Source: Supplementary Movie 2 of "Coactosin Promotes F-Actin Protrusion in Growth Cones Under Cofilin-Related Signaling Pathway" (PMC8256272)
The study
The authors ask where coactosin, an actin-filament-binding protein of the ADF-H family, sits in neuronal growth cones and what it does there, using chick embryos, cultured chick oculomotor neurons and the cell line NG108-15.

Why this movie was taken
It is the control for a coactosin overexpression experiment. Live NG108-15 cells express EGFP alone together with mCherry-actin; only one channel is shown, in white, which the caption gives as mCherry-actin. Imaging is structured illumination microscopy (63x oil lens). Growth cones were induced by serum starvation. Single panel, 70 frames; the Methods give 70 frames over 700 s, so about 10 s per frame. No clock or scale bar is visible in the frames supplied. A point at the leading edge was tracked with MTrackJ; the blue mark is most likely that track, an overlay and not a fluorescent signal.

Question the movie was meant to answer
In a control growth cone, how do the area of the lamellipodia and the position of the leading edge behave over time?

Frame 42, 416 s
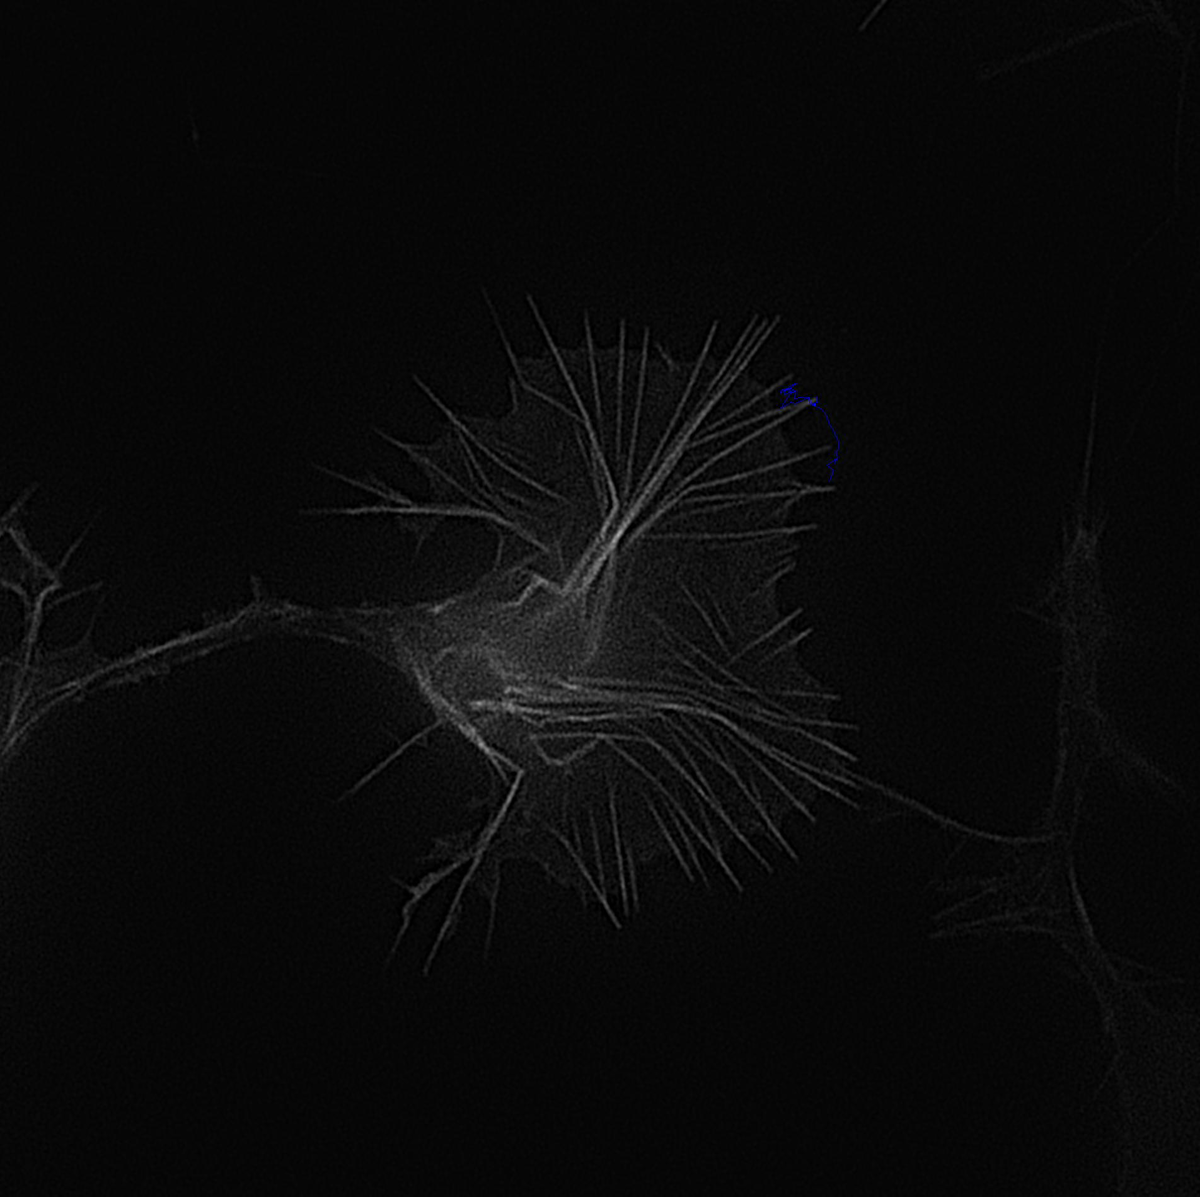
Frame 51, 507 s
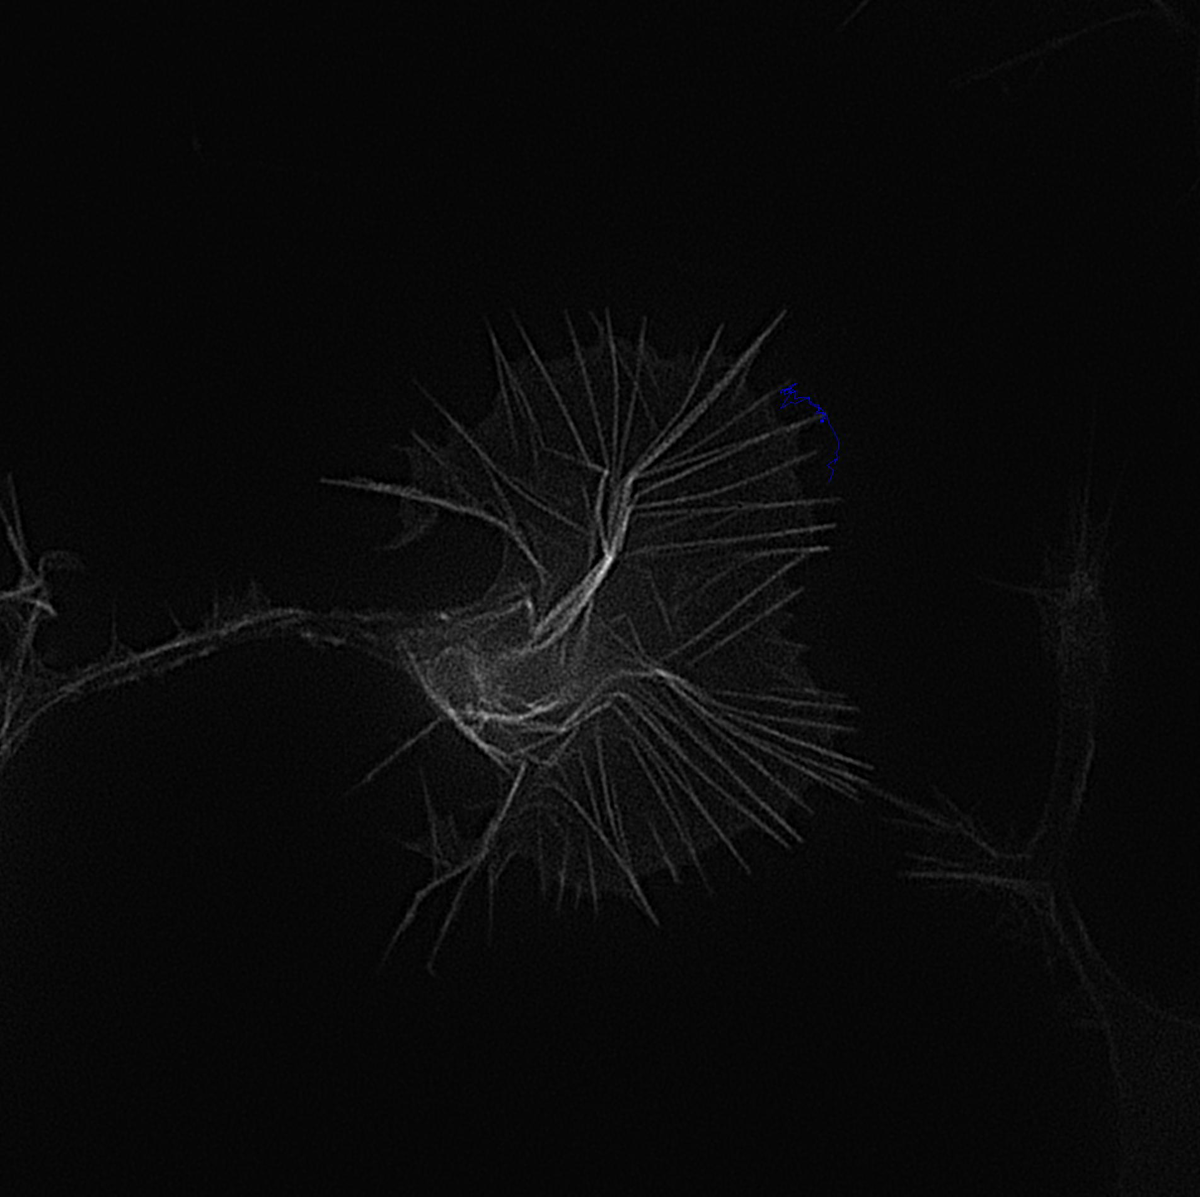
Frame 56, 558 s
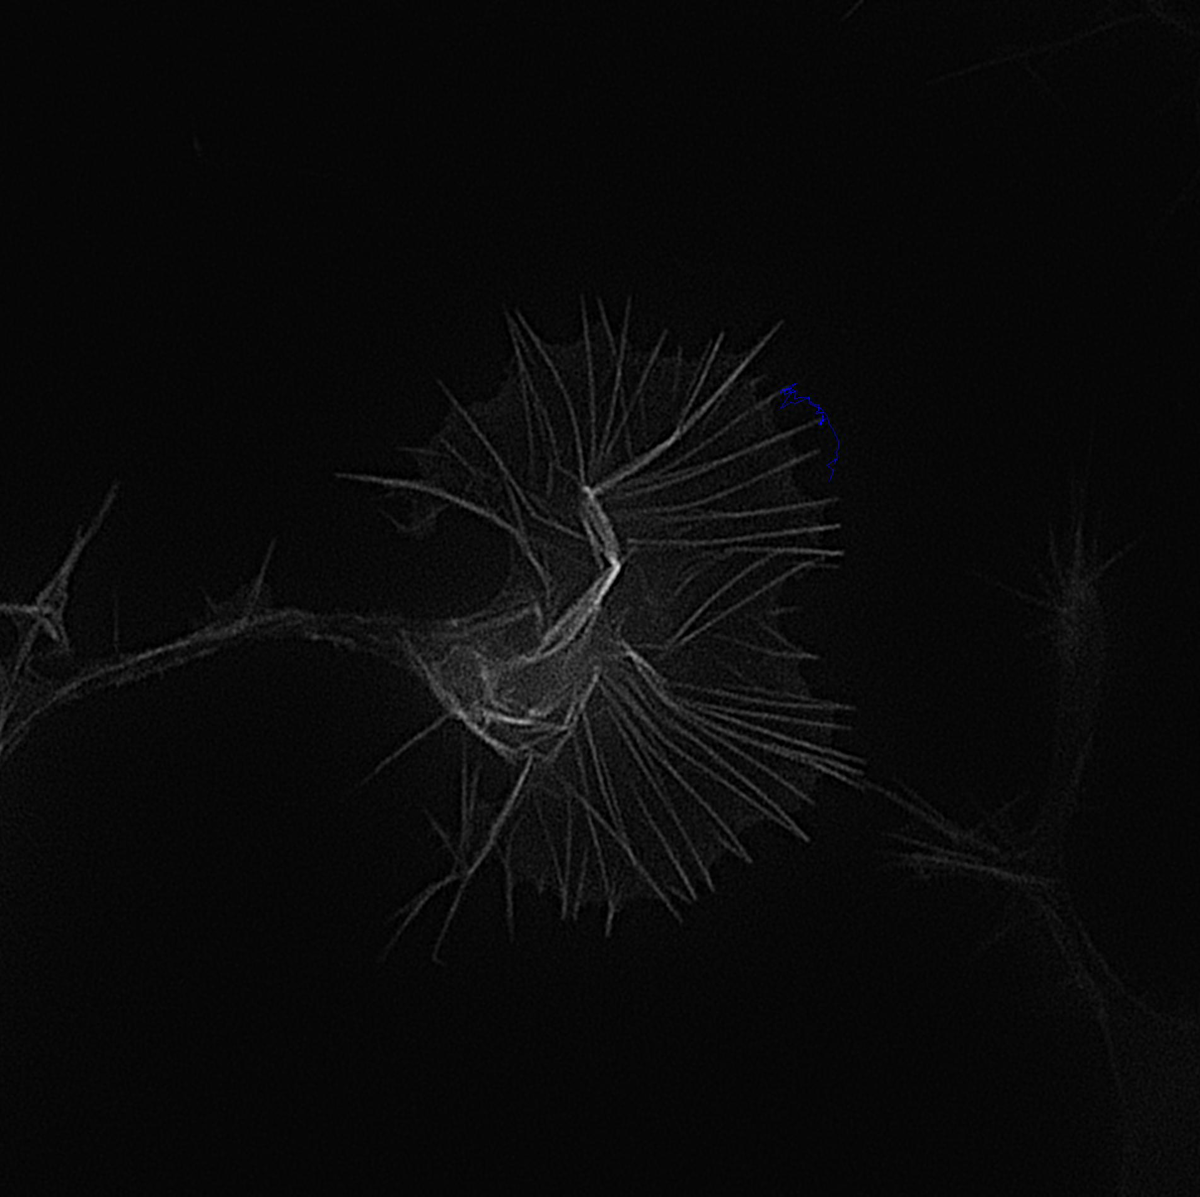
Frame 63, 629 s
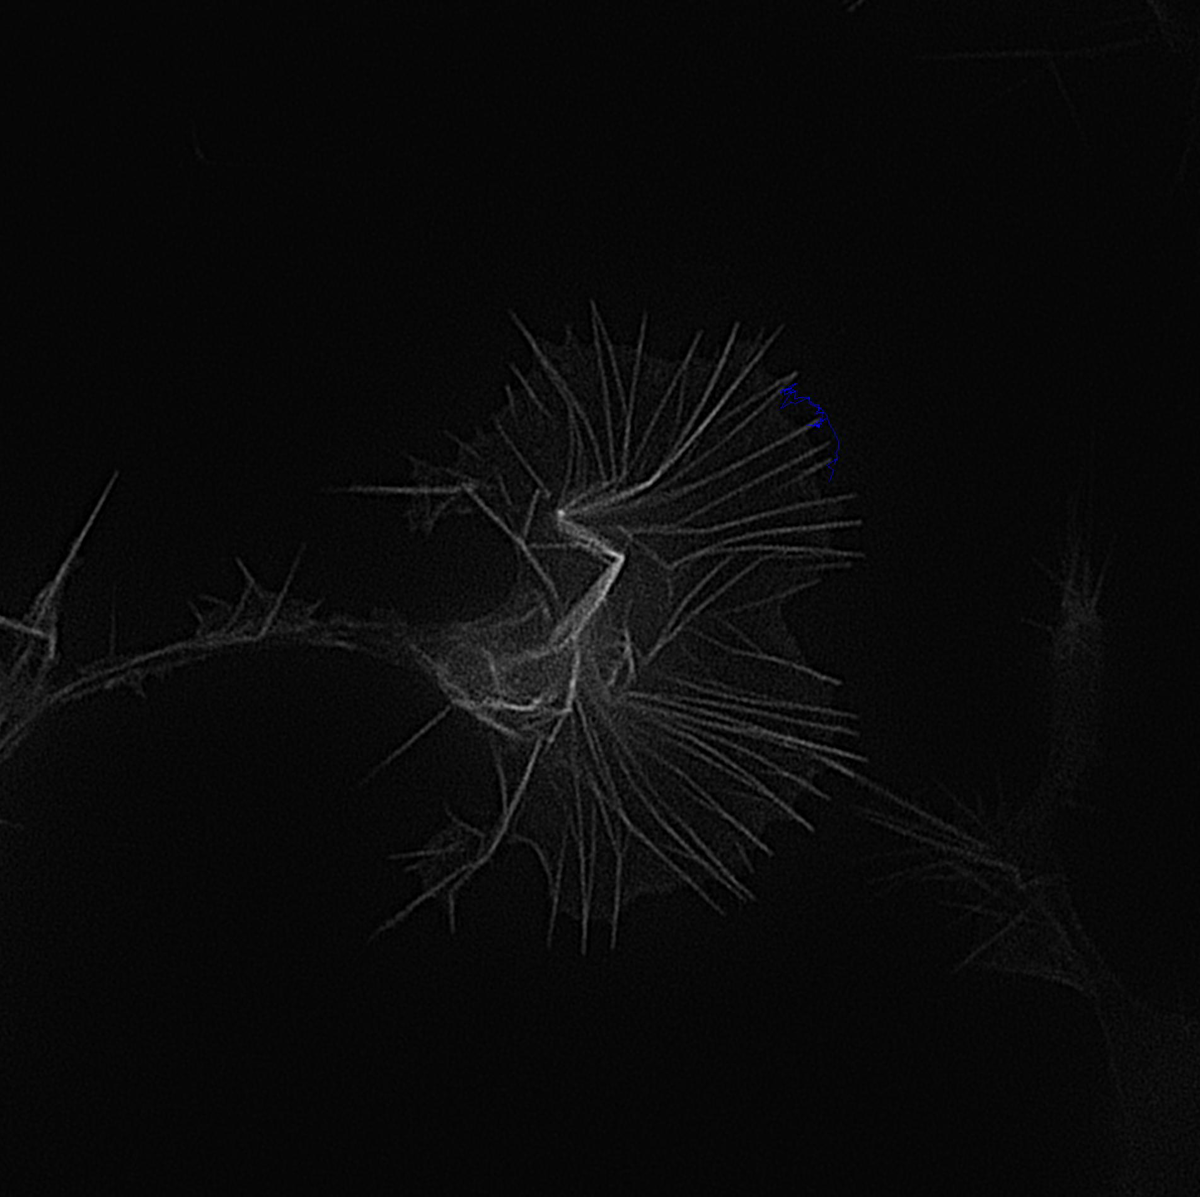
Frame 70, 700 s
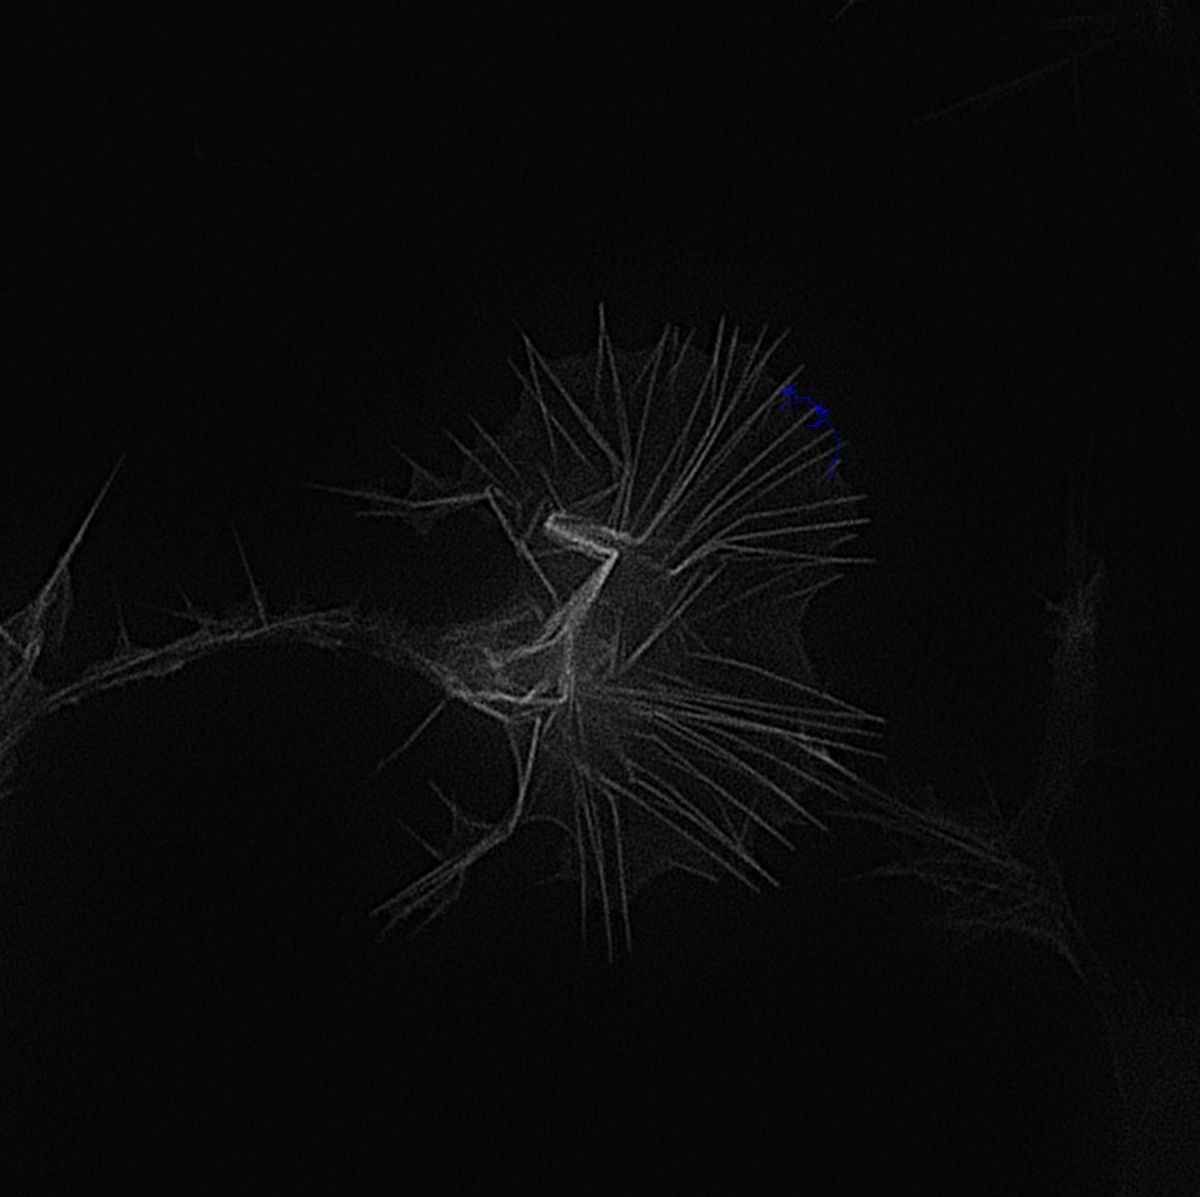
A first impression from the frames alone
A thick actin trunk folds like an accordion, with arms of similar length and a late new hinge, without visibly breaking. Frames show: from about 500 s the trunk bends at an inner corner that hardly moves. A second corner travels toward the neurite until the arms lie almost parallel. From about 639 s a further bend appears where the fan bundles enter, so the late outer arm is about as long as the inner one, and the new hinge forms near where the previous outer corner first appeared. Established: bundle roots buckle in the transition zone of other growth cones and are usually disassembled. Inference: a fixed resisting site may fold incoming actin in regular lengths, and this bundle is protected or too thick to be severed quickly. Repeated folding with a characteristic length goes beyond the simple picture of buckling followed by disassembly, but there are only two or three folds in one cell.

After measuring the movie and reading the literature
A thick actin bundle folds into a zigzag
In one nerve-like growth cone, a bundle of actin swept inward folded at sharp hinges into a zigzag of straight pieces that stayed joined and bright for minutes, an orderly example of bundle kinking already described in this cell line.

This is one folding trunk in one control NG108-15 growth cone, with three timed hinges. No myosin, cofilin, fascin or membrane marker, drug or z-stack is available, so the cause is untested.

What is seen. Bundles of the upper fan converge into a bright trunk that folds into a zigzag. Focus, bleaching and saturation do not explain it. The inner corner, B, stays within about 20 px from frame 50. The outer corner, A, sweeps about 100 px toward the neurite side while its angle closes from 143 to 14 degrees, and the arm between them settles at 75-79 px. A third hinge, C, appears where the fan enters, 27 px from where A was first traced. A path test with no seed at C puts the bend 92-97 px from A in each of frames 58-67, so C stays at one place on the bundle. Its start lies between frames 58 and 62.

What went against the first reading. Arms are about 31, 97, 76 and 97 px, so there is no single fold length. A-C is dimmer and composite, and its brightness cannot be followed reliably. B was not always a fixed site: it began as a smooth bend on the left fan bundle, sharpened by frame 38, moved inward and stalled. A regular birth distance from the cell edge did not survive a stricter threshold. The two inner arms show no net signal loss over 210 s at three background widths, though B-A dips near frame 56.

Other movies. A converged trunk folds sharply in 2 of 2, both with coactosin overexpressed. There the fan bundles leave the corner, the angle holds near 54-62 degrees and one arm shortens, from 73 to 47 px and from 115 to 55 px. The serial, joined zigzag is seen in 0 of 2.

Inference. Inward flow compresses converging bundles against a stalled proximal part, and they kink. Partial severing or local myosin II action at hinges remains possible.

Literature. The source paper, read through, does not mention it; its figure for this experiment plots area and extension. The nearest paper, on NG108-15 fold collapse (PMC3705140), already describes merged bundles that kink sharply into straight linked segments and fold by up to 180 degrees. Root buckling in the transition zone is well established (PMC3281045). What is left as new is the serial, alternating order in a cone that stays spread, seen once: a good example, not a new kind.

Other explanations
1. Hinges are local break or severing points linking rigid segments, as proposed for fold collapse (PMC3705140). For: very sharp corners, straight arms; those authors argue contraction without severing would give arcs. Against: no gap is resolved, B started as a smooth curve, no net signal loss in D-B or B-A; but the dip in B-A near frame 56 and the resolution leave partial severing open. About 35%; may follow buckling.
2. Separate bundles meeting or crossing, not one folded trunk. For: A-C is dim and composite; the trunk forms by merging; in Video_1 and Video_3 the second arm seems to be another bundle. Against: at A both arms end at one point without overshoot; the A-to-fan bundle is continuous and nearly straight in frames 54-57 before C bends it at a constant 92-97 px from A. About 10-15% for A-C.
3. Local myosin II contraction at hinges as main driver. For: bundle kinks near the filopodial base are attributed to myosin II elsewhere (PMC9068697). Nothing here discriminates. About 30%, overlapping with the above.
4. Focus, drift or display artefact. Against: steady focus and brightness, neighbours do not deform in step. Under 2%.
5. An intrinsic wavelength. For: three arms of 76-97 px. Against: the 31 px arm, two intervals, edge distance not robust. About 5%.

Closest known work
PMC3705140 (opened), the nearest: NG108-15 growth cones with LifeAct. Same: filopodial bundles merge into thick ones, kink sharply and fold, one by 180 degrees; folded bundles are linked segments that stay straight; folding also occurs in fully spread cones. Differs: described as fold collapse, with falling filopodia number and folding onto the edge of the central domain; no serial alternating hinges, arm lengths or hinge timing in the passages read; its movies were not seen.
PMC9068697 (opened): kinks near the base of growth-cone filopodia, one tomogram with a 90-degree kink and cofilin-decorated filaments near the apex. Differs: thin bundles, kinks read as breakdown.
PMC3281045 (opened), Aplysia: buckling of filopodial roots marks the transition zone; no root buckling in blebbistatin; buckled bundles pile up in jasplakinolide. Differs: no serial folding of a thick trunk.
PMC7296148 (opened), fibroblasts: bundles fuse, then buckle and break. Differs: short bundles.
PMC10949937 (not opened; abstract): fascin bundling slows cofilin disassembly; a lead only.
PMC8960877 (not opened; abstract): filopodia twist and buckle; free filopodia.
Left as new: several opposite-sided hinges added in turn to one joined trunk, with measured near-constant arms, seen once.

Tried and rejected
- One fold length: rejected, arms 31-97 px.
- Fixed birth distance from the edge: looked regular in a check (about 144-164 px), failed at stricter thresholds; dropped.
- Firm onset of C at frame 59: dropped; that frame came from my seed, and the seed-free bend clears its baseline only from frame 62.
- Persistence of A-C by intensity: not shown.
- Flow by cross-correlation: small values, wide scatter; not used.
- Area by threshold: includes halo; not used.
- Scale from the power spectrum: too rough. Video_1's 2 um bar is about 46 px, but its scaling need not match.
- Script failures: a check gave no output, rerun as; end of a check crashed, redone in a check. The term search in a check was faulty.
- Frame 44 in a check misfits D.
- Control against coactosin difference in persistence: one cell against two, different geometry; no claim.

